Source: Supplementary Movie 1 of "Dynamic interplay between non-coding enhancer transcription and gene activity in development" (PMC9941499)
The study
The authors film living Drosophila embryos carrying engineered reporter loci, to test how non-coding transcription at an enhancer relates to activity of the gene linked to it on the same chromosome.

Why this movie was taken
It compares three versions of one locus: an MS2-tagged yellow reporter gene with a PP7-tagged sna shadow enhancer about 7.5 kb downstream of its promoter. Top row: no added transcription start site at the enhancer (- TSS). Middle: minimal core promoter motifs added beside the enhancer (+ TSS). Bottom: the same site with its Initiator motif mutated (TSS weak). Magenta (left column) is PP7, nascent RNA from the enhancer region; green (right column) is MS2, nascent RNA from the reporter gene; grey is His2Av, marking nuclei. Confocal maximum projections of 18 planes, about 16.8 s apart, from entry into nuclear cycle 14; printed clock 0.0 to 50.0 min. Ventral view, anterior left. Scale bar 30 µm.

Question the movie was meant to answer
How do enhancer-region and reporter-gene transcription signals compare among the three loci over nuclear cycle 14?

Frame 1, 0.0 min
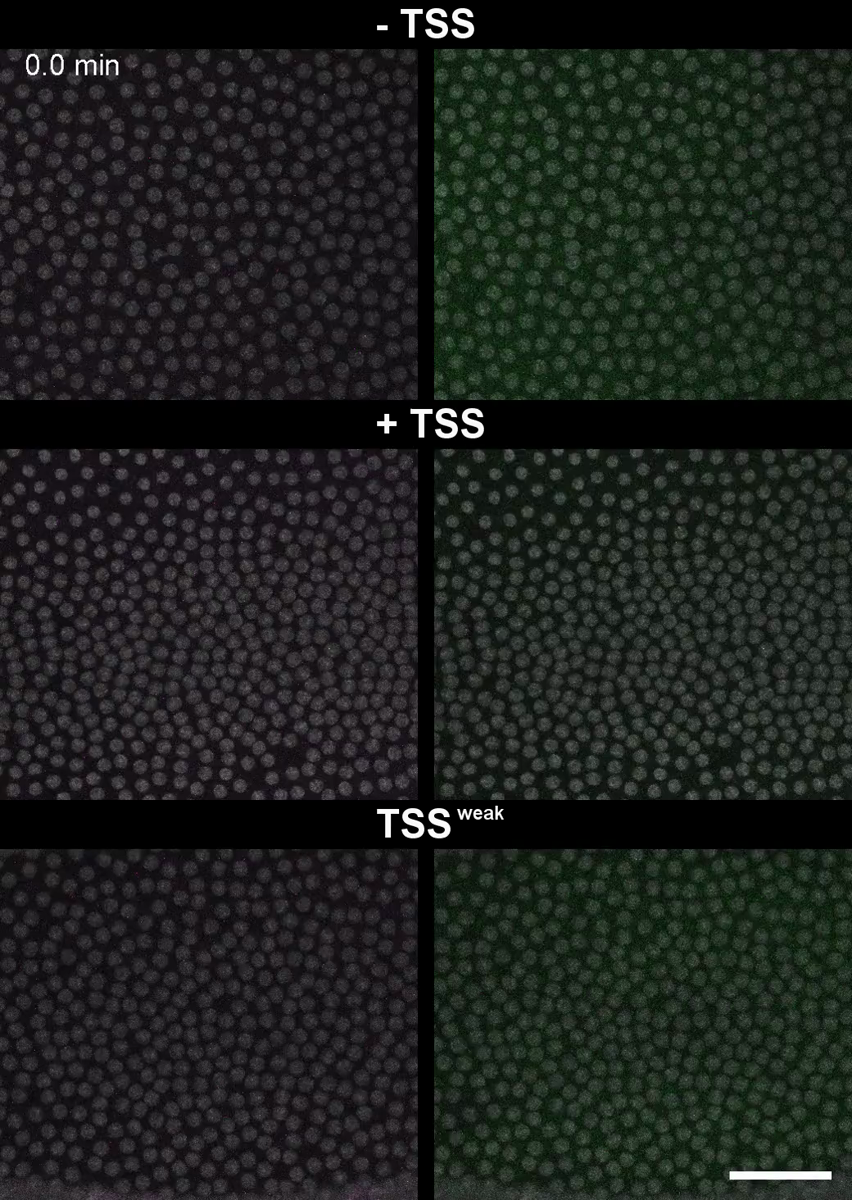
These are syncytial Drosophila embryos, whose nuclei share one cytoplasm just beneath the surface and are only enclosed by membrane during nuclear cycle 14. On the ventral side, Dorsal and Twist normally activate the sna shadow enhancer in the future mesoderm. Here that enhancer drives yellow from about 7.5 kb away, probably through repeated contact or shared clusters of transcription factors and polymerase. RNA polymerase II transcribing either tagged region makes RNA stem-loops that collect fluorescent coat protein, so an active locus should appear as a nuclear spot: MS2 for the gene, PP7 for the enhancer region. Comparing the three loci asks whether initiation at the enhancer helps the gene, competes with it or makes little difference.

All three embryos are entering cycle 14. His2Av marks small, round, separate interphase nuclei with no mitotic figures, as expected shortly after the thirteenth division. I see no convincing MS2 or PP7 spots, so neither region has yet built up detectable nascent RNA; mitosis generally aborts transcription, and polymerase must reload and elongate. The diffuse MS2-channel haze, stronger in the − TSS and TSS weak embryos, is most likely unbound coat protein rather than reporter activity. Nuclei are packed more densely in parts of the + TSS embryo, so raw spot counts will need care.

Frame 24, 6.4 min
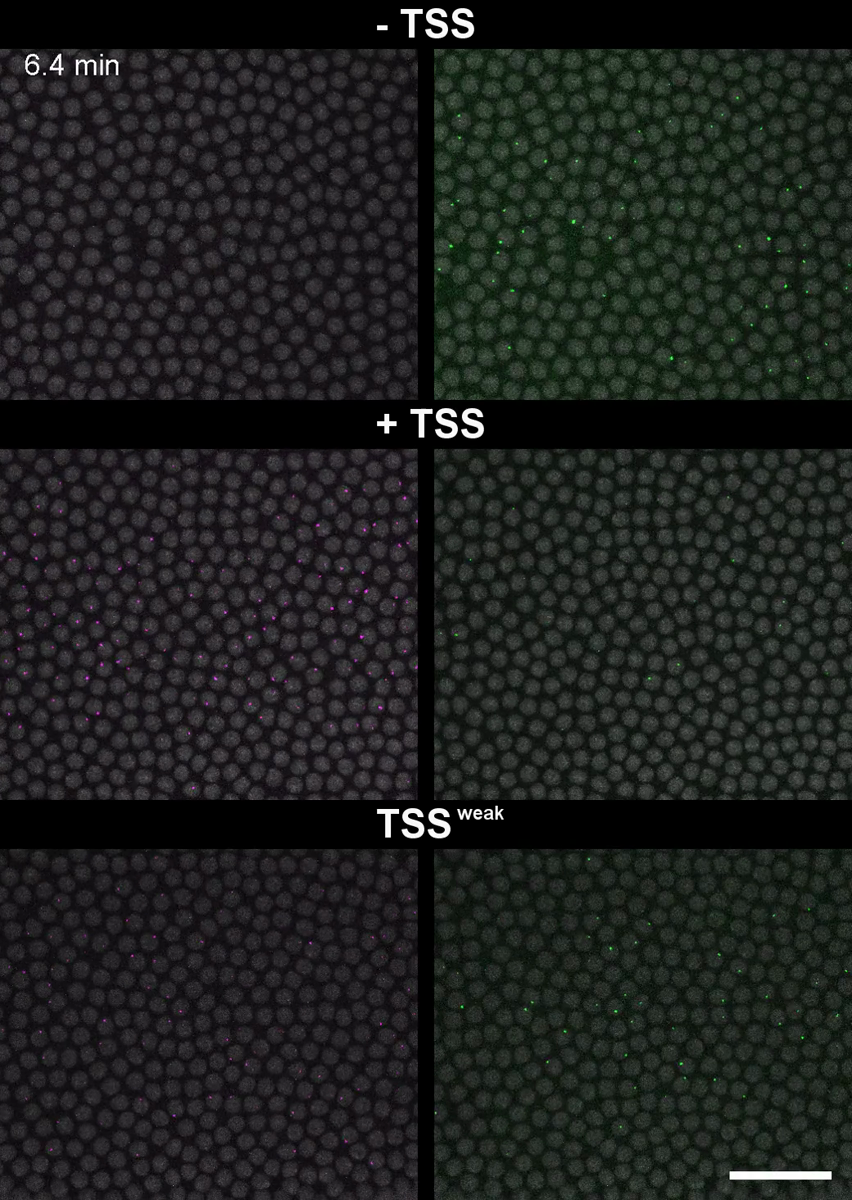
The loci are restarting transcription after mitosis, and which unit they start depends on the enhancer site. The first faint spots appear about 3 min in, then multiply and brighten, consistent with polymerase reloading and stem-loop RNA accumulating. Only scattered nuclei respond so far, suggesting each allele switches on stochastically.

Without an added TSS, dozens of nuclei show MS2 and none convincingly shows PP7. With it, PP7 marks many nuclei but MS2 only a handful. The Initiator mutant is intermediate: its PP7 spots are fewer and dimmer, and MS2 recurs in many nuclei. Because PP7 shows the + TSS enhancer is active, lack of activators hardly explains its quiet gene. Probably the nearby start site captures polymerase or factors that would otherwise serve yellow, though a merely delayed gene or embryo-to-embryo variation remains possible.

His2Av nuclei have enlarged, as expected during interphase import and chromatin decondensation. The uneven packing I flagged in + TSS has largely evened out, so it now matters less.

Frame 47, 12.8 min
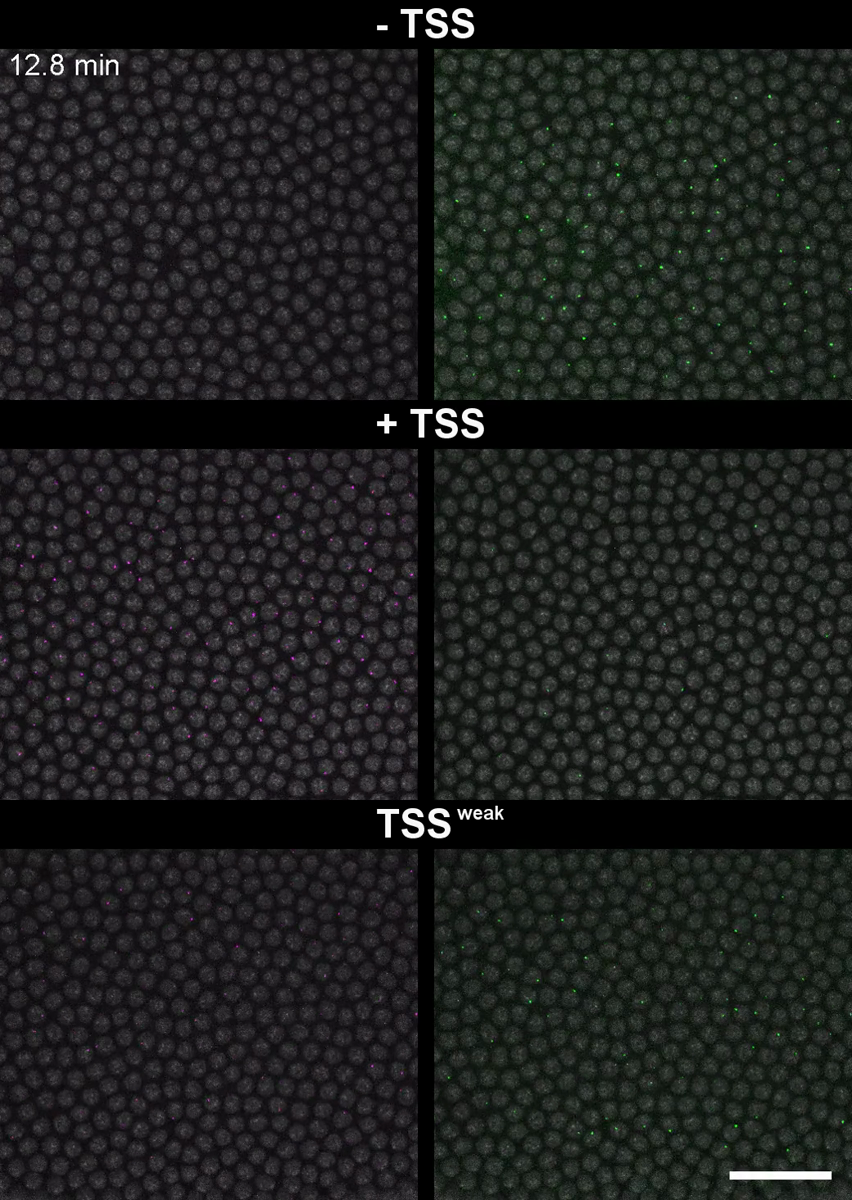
The loci are still building up to sustained, intermittent transcription, and the ranking of the three constructs holds. In the − TSS embryo, yellow becomes active in more nuclei, from about 50 with MS2 at 6.4 min to about 80 now, while individual alleles switch: one nucleus with a strong MS2 spot at 6.4 min keeps it for about three more minutes and then fades, and most of the spots bright then are dark by 12.8. Polymerases probably load in convoys and then run off.

In + TSS, PP7 spread until about 9 min and still marks as many nuclei as at 6.4, but its spots are dimming, so each enhancer probably carries fewer polymerases. MS2 remains in only about ten nuclei. Another six minutes of near-silence weakens my delayed-gene explanation and favours competition, although this is still one embryo. In TSS weak, PP7 peaked near 7 min and has fallen by about half. MS2 reached a plateau by about 8 min, with no clear compensating rise since.

His2Av has become more granular, with bright intranuclear foci, probably heterochromatin compacting, as is known for cycle 14.

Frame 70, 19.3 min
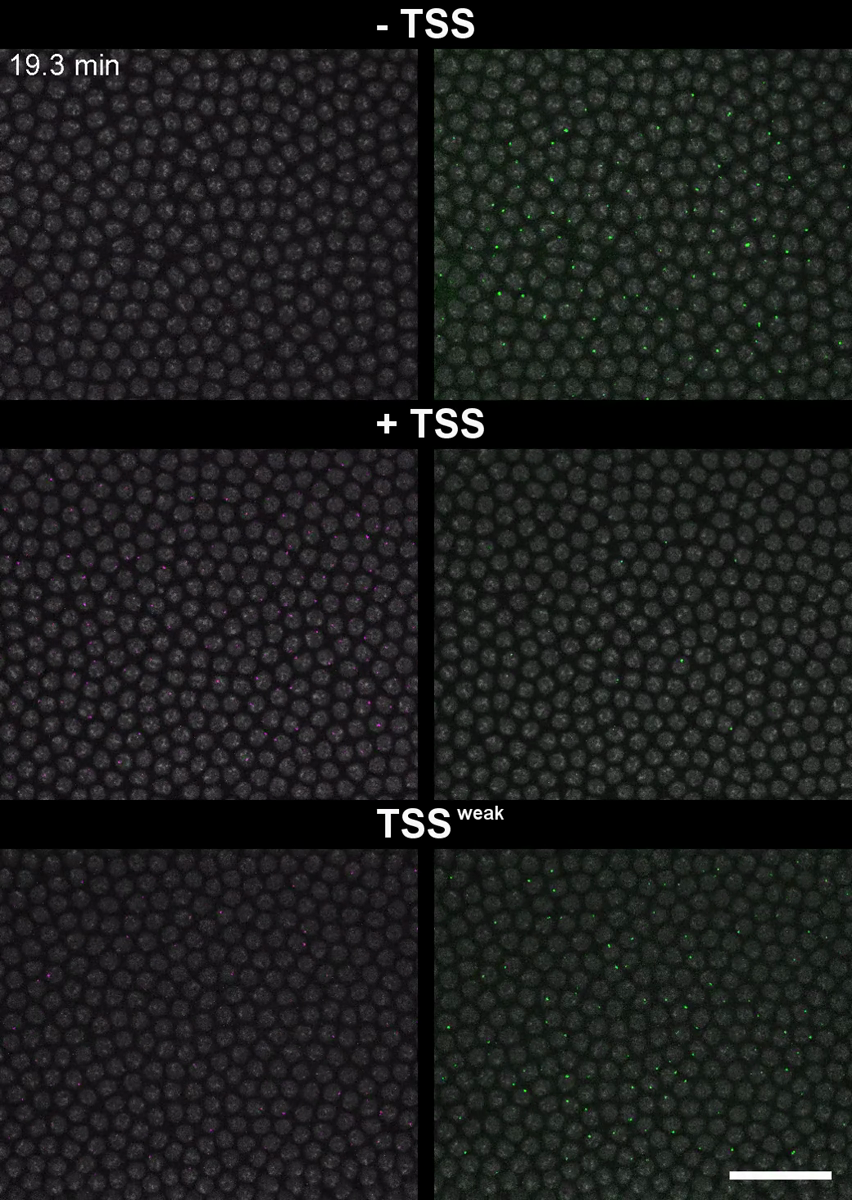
Yellow is now being transcribed more widely in the TSS weak embryo: MS2 spots multiply, mostly after about 15 min, approaching the − TSS embryo, while PP7 holds at about two dozen nuclei. This is the rise I did not see at 12.8 min. Weakening the Initiator probably leaves more enhancer output for the gene, but PP7 fell well before MS2 rose, so the two are not a simple see-saw within this embryo.

In − TSS, yellow keeps bursting with a changing set of nuclei, and one nucleus holds a strong MS2 spot from about 16 min onward, suggesting repeated polymerase loading.

In + TSS, PP7 spots dim further and become somewhat fewer, yet MS2 remains rare, so a moderate drop in enhancer transcription does not release the gene. One nucleus does sustain strong MS2 from about 13 to 18 min before it drops to a weak, interrupted spot, and a second lights up strongly from about 16 min and is still on. Neither shows PP7 during these bursts. The yellow promoter therefore works, and the added start site probably makes bursts rarer rather than blocking them outright.

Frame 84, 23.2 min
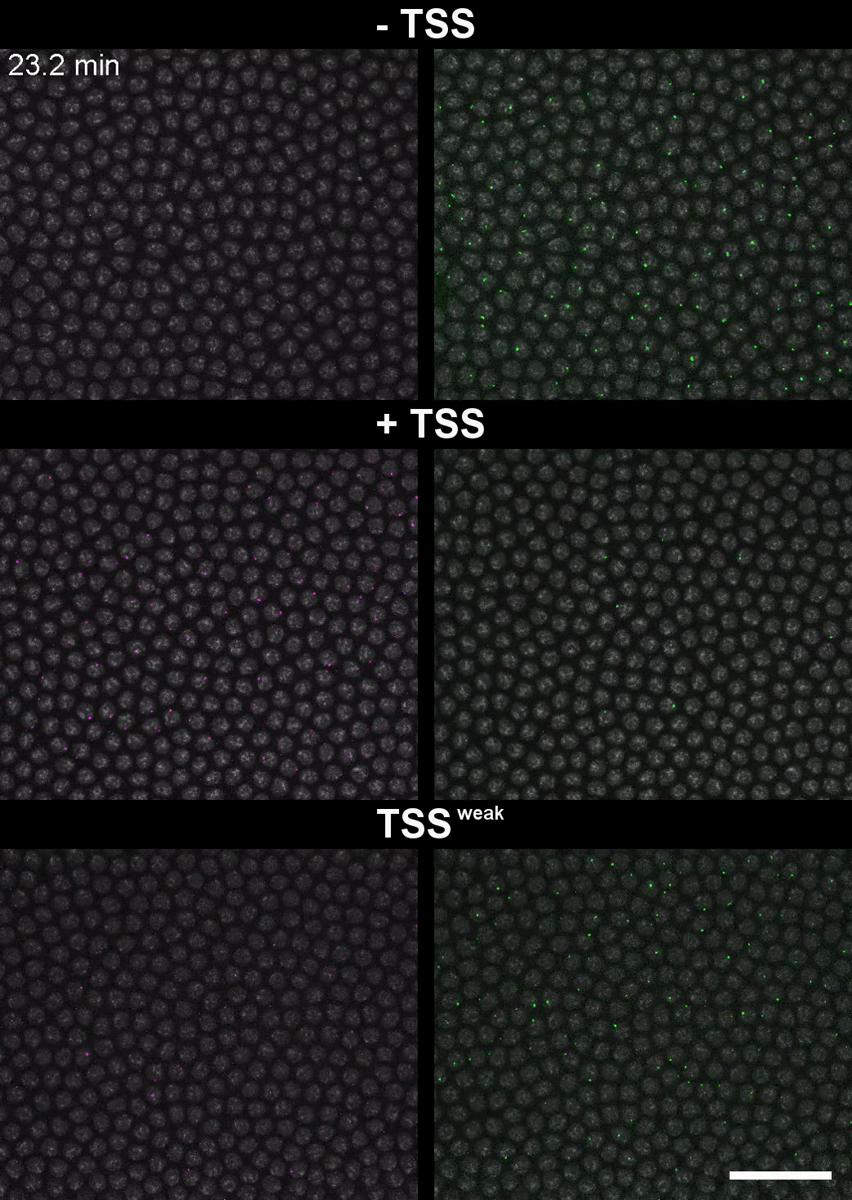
The three loci keep their ranking, and mainly the set of active alleles turns over. In the − TSS embryo, MS2 now marks somewhat more nuclei, many with modest spots, so more yellow alleles are being transcribed at once. The nucleus with the sustained strong spot holds it until about 22.6 min and is clearly dimmer by 23.2, so even that long active period is finite, probably because polymerase loading slowed and engaged polymerases ran off.

In TSS weak, the MS2 rise has levelled off: some bright spots fade as different nuclei light up, suggesting asynchronous bursting rather than continued recruitment of alleles. PP7 remains sparse.

In + TSS, the PP7 decline I noted has stopped, with scattered spots still firing and some slightly brighter, while MS2 appears in only a few nuclei. This persistent imbalance still fits competition for polymerase or activators, but interference by enhancer transcription itself could also explain it.

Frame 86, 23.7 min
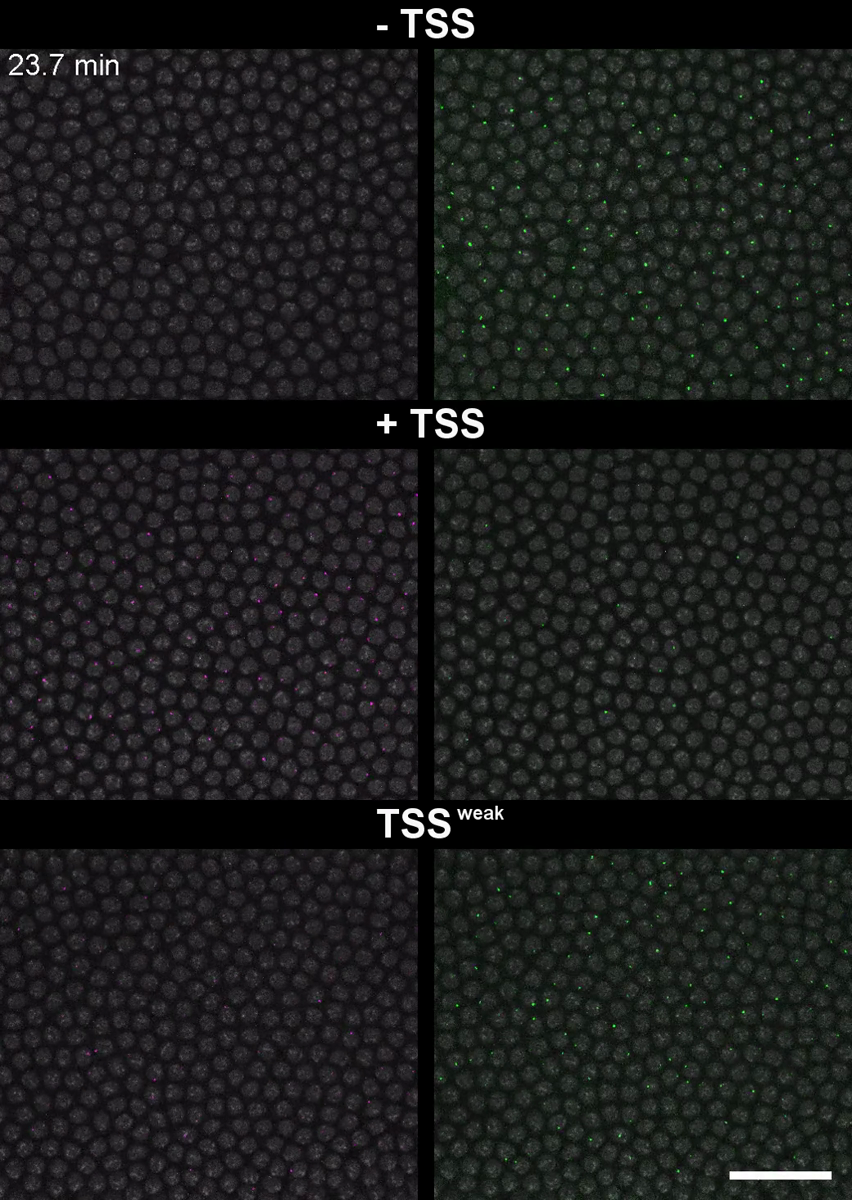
Transcription is essentially steady over this half-minute, and the ranking of the three loci is unchanged. That is expected: polymerases on another reporter in the fly embryo elongate at about 1.7 kb per minute (PMC8162642), so a loaded gene should need minutes to clear, and 0.5 min mostly reveals how persistent each allele's signal is. In the − TSS and TSS weak embryos, nearly all bright MS2 nuclei stay lit. One of the brightest − TSS nuclei dims progressively, probably because polymerases near the end of yellow are leaving faster than new ones load.

In + TSS, a couple of the few MS2 spots weaken and one or two faint ones appear elsewhere, while many nuclei keep PP7. Yellow therefore still fires only sporadically, but single-frame changes in such faint spots are too close to noise to score as bursts. His2Av foci look smoother in − TSS and + TSS but not in TSS weak; so abrupt a change fits refocusing of those two recordings rather than chromatin decondensing.

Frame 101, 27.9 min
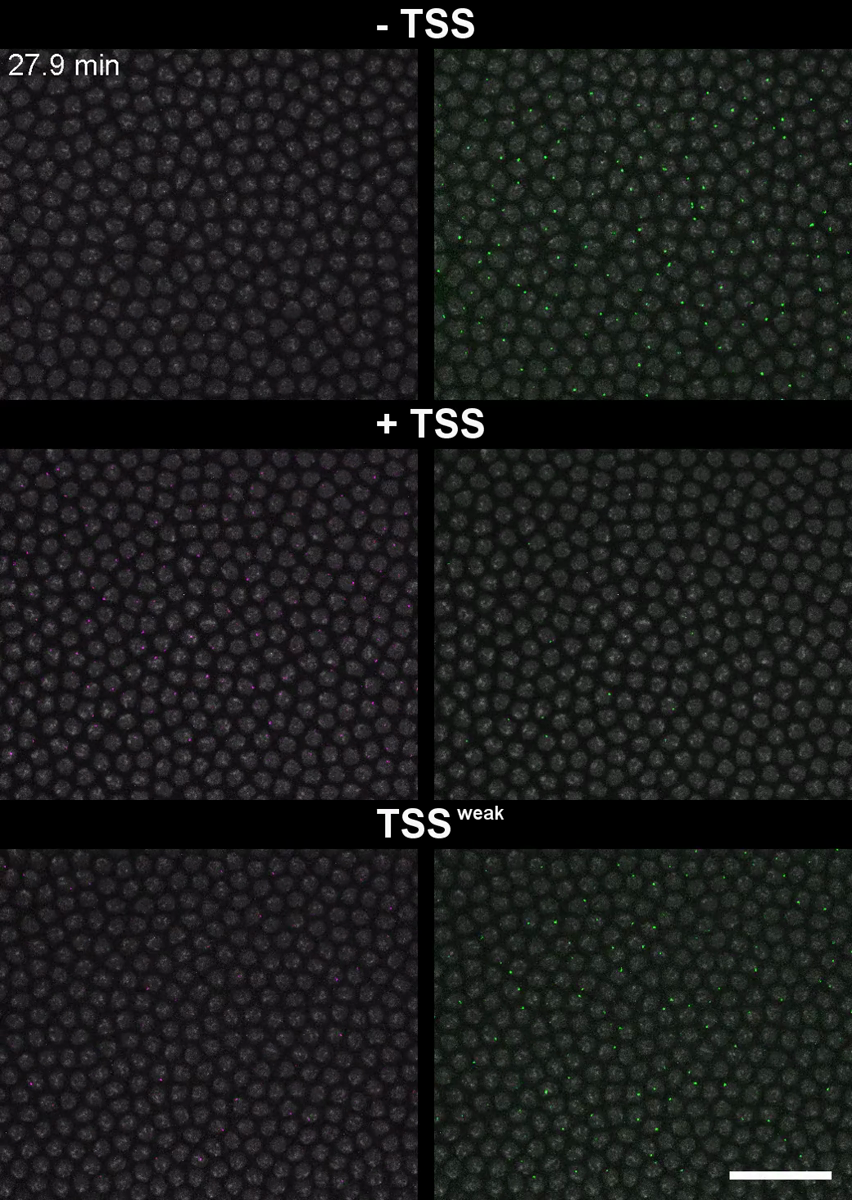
The yellow alleles keep bursting asynchronously, and four minutes is long enough to see much of the active set replaced. In the − TSS embryo, over 40% of the nuclei with bright MS2 at 23.7 min have dimmed while others have lit up, leaving the population broadly active. TSS weak behaves similarly, with PP7 in only about twenty nuclei. Because − TSS sustains this bursting without convincing PP7, the enhancer can activate yellow without detectable transcription through the PP7-tagged region, although RNA below detection or outside the tag would be missed.

In + TSS, the PP7 plateau I noted at 23.2 min holds, rising slightly until about 26.5 min and only starting to slip by 27.9. MS2 is neither released nor lost: about ten nuclei carry a spot, nearly all of them different from those at 23.7 min. The gene's rare bursts therefore move through the population instead of belonging to a few permissive nuclei, which fits a site that lowers the chance of a burst. Because enhancer transcription hardly fell here, this interval does not test whether losing it would free yellow.

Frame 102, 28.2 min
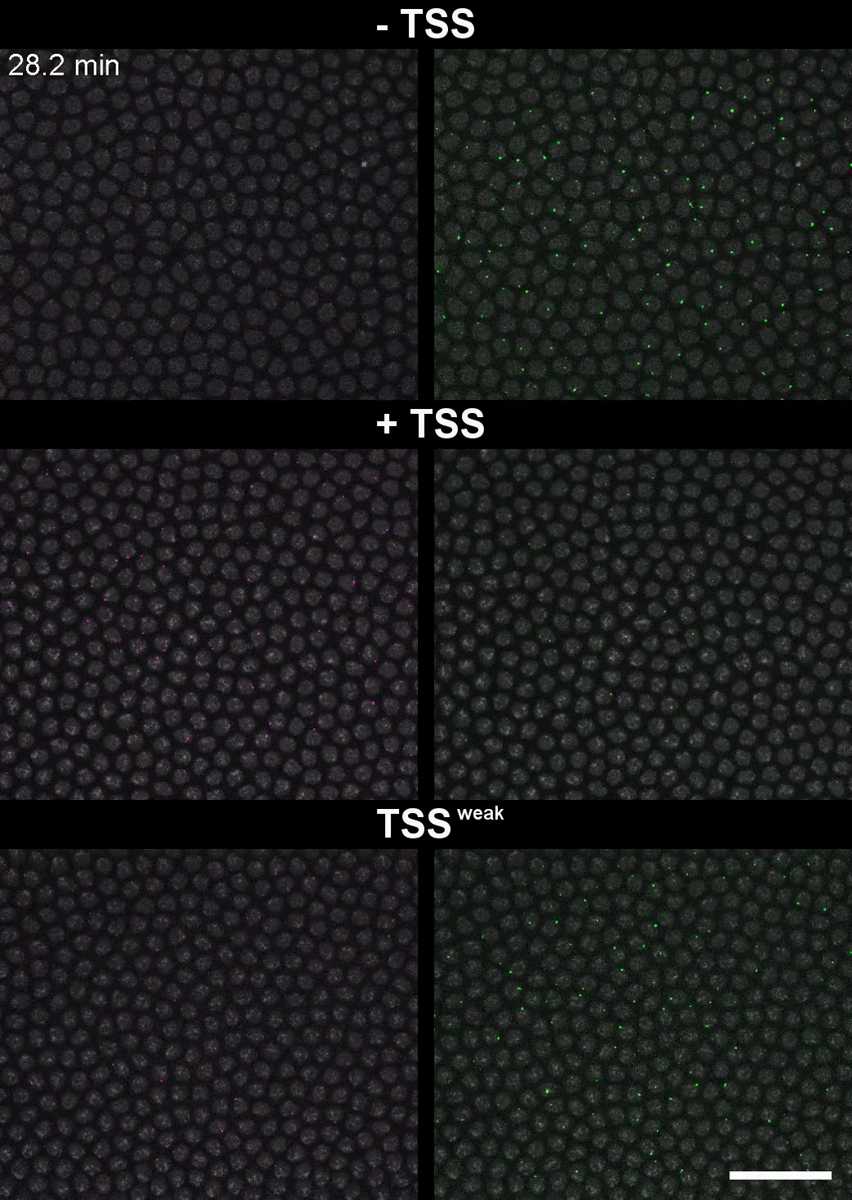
Transcription at all three loci is essentially unchanged over this single 17-second interval. In the − TSS and TSS weak embryos, nearly every nucleus with a bright MS2 spot keeps it, with only small intensity changes. This is expected if each spot pools several polymerases spread along yellow: losing or gaining one or two barely alters the nascent RNA, so the turnover seen over the previous four minutes must build up gradually.

In + TSS, most PP7 spots persist, though they are a little fewer and dimmer, and MS2 stays on in most of the eight to ten nuclei that had it, so there is still no sign of the gene being released.

His2Av foci in − TSS smooth out abruptly, as they did at 23.7 min. Chromatin is unlikely to decondense almost everywhere in one frame, so refocusing is the likelier cause. It affects that embryo alone, so it does not explain the PP7 dip in + TSS. That dip is within the frame-to-frame scatter, and one frame cannot show whether polymerases are leaving the enhancer.

